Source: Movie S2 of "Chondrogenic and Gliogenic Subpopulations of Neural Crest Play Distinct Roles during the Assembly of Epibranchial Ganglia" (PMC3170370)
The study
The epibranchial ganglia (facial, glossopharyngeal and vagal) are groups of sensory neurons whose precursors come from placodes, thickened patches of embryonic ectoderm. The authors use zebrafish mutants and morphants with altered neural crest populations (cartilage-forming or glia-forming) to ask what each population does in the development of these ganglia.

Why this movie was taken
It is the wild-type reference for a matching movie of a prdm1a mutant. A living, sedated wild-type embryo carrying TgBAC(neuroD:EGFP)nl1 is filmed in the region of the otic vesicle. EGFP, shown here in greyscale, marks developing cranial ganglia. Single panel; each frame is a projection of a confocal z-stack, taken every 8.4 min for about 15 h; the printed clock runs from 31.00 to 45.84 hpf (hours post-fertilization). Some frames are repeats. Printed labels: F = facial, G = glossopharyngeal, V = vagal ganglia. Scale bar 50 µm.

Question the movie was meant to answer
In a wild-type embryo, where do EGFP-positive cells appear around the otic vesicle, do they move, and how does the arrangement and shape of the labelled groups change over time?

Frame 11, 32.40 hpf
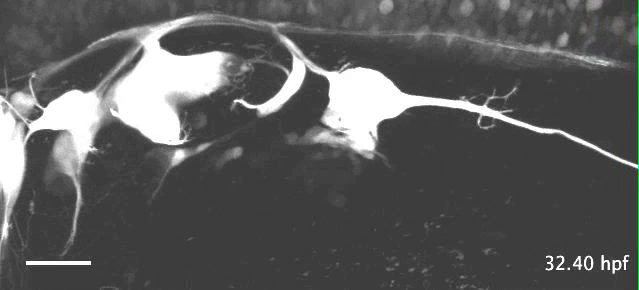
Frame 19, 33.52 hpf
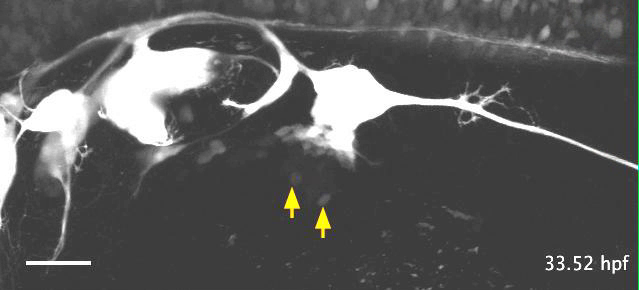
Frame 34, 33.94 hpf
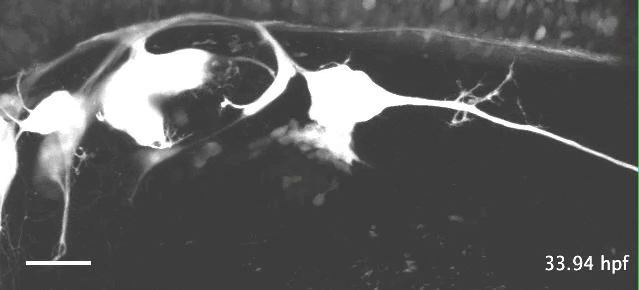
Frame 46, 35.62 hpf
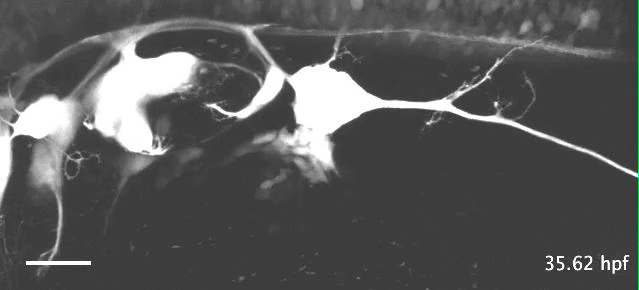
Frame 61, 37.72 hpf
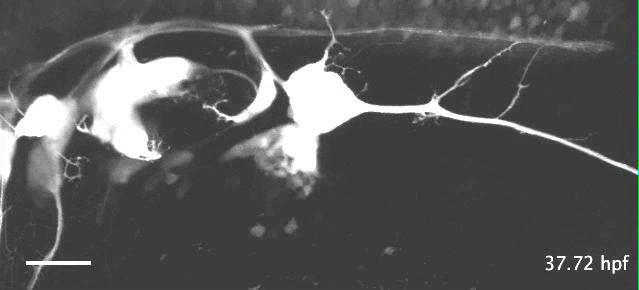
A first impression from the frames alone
Vagal recruitment looks like a relay: a new batch of precursors appears as the previous batch joins. Frames: the first low pair becomes visible at about 32.4-33.5 hpf, and its last member joins the ganglion at about 35.9-36.3. A deeper pair becomes detectable at about 35.8-36.0, and its last member is drawn in at about 40.5-41.2. The next dim cells appear from about 40.9. Both handovers fall within roughly half an hour. The background describes only that cells appear and move. Inference: departure of committed cells could release neighbours from Delta-Notch inhibition, or free a limited placodal niche, so that neuroD onset and departure are coupled. The alternative is a continuous supply sampled by chance, since this is one embryo and two handovers, with an EGFP detection threshold and a maturation delay.

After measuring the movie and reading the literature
Vagal precursors overlap; no relay is shown
In this one fish embryo, new nerve-cell precursors below the vagal ganglion light up before the last of the earlier ones has left, at both changeovers seen, so the movie gives no evidence that one batch leaving switches on the next.

The test that would settle this, removing early cells and watching the next, was not done, and there is only one wild-type embryo of this stage. What follows concerns what is seen; cause is untested.

The vagal ganglion grows as placodal cells below it switch on neuroD:EGFP and climb in. The first reader saw two pairs, then further dim cells, each group appearing as the last joined, and proposed a relay. The cells are real; the relay is not supported.

With contrast stretched just above the display floor, the groups overlap. The right arrowed cell, A, is followed back to the first frame, 31.0 hpf, long before its stated appearance, and joins at about 34.6. B joins at about 36.1. A third cell, C, appears beside B and joins at about 36.7. The deep pair also hides a third cell, F, which appears at about 37.2 between two bright neighbours and brightens there for over an hour. Release from inhibition by committed neighbours, or a full niche, would not predict that.

In 2 of 2 handovers the successors appear before the last predecessor joins. For D and E the lead over B and C is at least 0.4 h; for H over D it may be almost nothing. EGFP needs time to mature (established knowledge), so D and E were active earlier still, and the departure of B and C cannot be their trigger.

Some timings do fit coupling: C follows A by about 0.3 h, F follows C by about 0.6 h, and D brightens faster after B and C join, although E does not. But only 2 of 5 joins are followed by an onset within 0.6 h, and shifted timings do as well in 67% of trials. These tests are weak, so a lagged effect of single cells is not excluded.

The prdm1a mutant does not decide the matter. Its departures cannot be dated, one object I first took for a new cell appears at the ganglion tip and fades, and a later tip cell would fit a handover.

The source paper already says that these cells upregulate EGFP and move dorsally; none of its figures, S1-S4 included, shows recruitment order. Deeper cells may come later because placodal patches mature in sequence, as in mouse; that is inference, without a pouch marker here. In the zebrafish statoacoustic ganglion, accumulated neurons suppress new specification, the opposite sign. An overlapping supply with onsets not driven by departures is about 75% likely.

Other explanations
(a) Positional sequence: later, deeper placodal patches switch on by a timetable, one per arch. For: D lies about 26 µm from C and 36 µm from B; vagal ganglia are in register with arches (Fig. S3); mouse epibranchial domains form cleft by cleft (PMC7044445). Against: no pouch or Pax2 marker here. About 40%; a version of the best explanation, not an alternative to it.
(b) Delta-Notch release by departing committed cells. For: Notch activation blocks Neurog2 in mouse epibranchial ectoderm. Against: D and E precede B and C's joining (2 of 2 cells), lie tens of µm away with no visible contact (fine processes below the floor would be unseen), and F lights beside two bright cells. About 4% as cause of these timings; inhibition among unlabelled cells is untested.
(c) A freed niche. Against: D/E arise at a new site; C lights beside B before B leaves. About 4%.
(d) Single-cell, lagged coupling: A's joining (34.5-34.8) precedes C by about 0.3 h and D/E by about 0.8-1 h; C's precedes F by about 0.6 h. Not excluded; no more than shifted timing gives. About 10%.
(e) Detection artefact: cells are real, tracked through many frames; blank-region specks reach 18-22 levels (90-95th percentile) but do not persist. Rejected for the cells, but it delays every onset.
Remaining probability: an unspecified shared influence.

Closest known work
Nearest: PMC3170370 (source, passages read): the same cells light up and move dorsally. Left as new: only the cell-by-cell times and their overlap in one embryo, a detail.
PMC3866233 (opened, passages): zebrafish epibranchial maturation; neurog1 reporter cells at the dorsal end of Pax2a arrays at 36 hpf; cites Fgf3 need for glossopharyngeal and small vagal ganglia. Fixed stage, no timing of departures.
PMC7044445 (opened, passages): mouse epibranchial domains form sequentially along clefts; Notch activation blocks Neurog2, loss of canonical Notch slightly reduces it, neighbours of N1ICD cells raise it. Mechanism only, no live departures.
PMC3499369 (opened, passages): in the zebrafish statoacoustic ganglion, accumulated neurons end new specification through Fgf5; ablating them expands neurog1. Real feedback, opposite sign, other ganglion.
PMC10651105 (opened, passages): pioneer neurons guide otic neuroblast migration; not onset.
PMC5705218 (abstract only): Eya1-Notch fate choice in mouse epibranchial placode.
My searches found no report of departure-coupled onset in epibranchial placodes.

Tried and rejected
Held frames, display floor and a one-frame floor shift at f66: do not create the cells. Automatic back-tracking jumped onto neighbours for C, F, H and a late tip cell; those stretches were discarded and onsets read from stretched panels and local maxima. Circular-shift test of closeness and directional test with join/onset ranges resampled: no excess, both underpowered. Looked for a step in brightening when B and C joined: D speeds up, E does not; inconclusive. Mutant counted first as evidence against the relay; withdrawn after a closer look showed one object appearing at the ganglion tip and departures undatable. No usable zebrafish EGFP lag found.

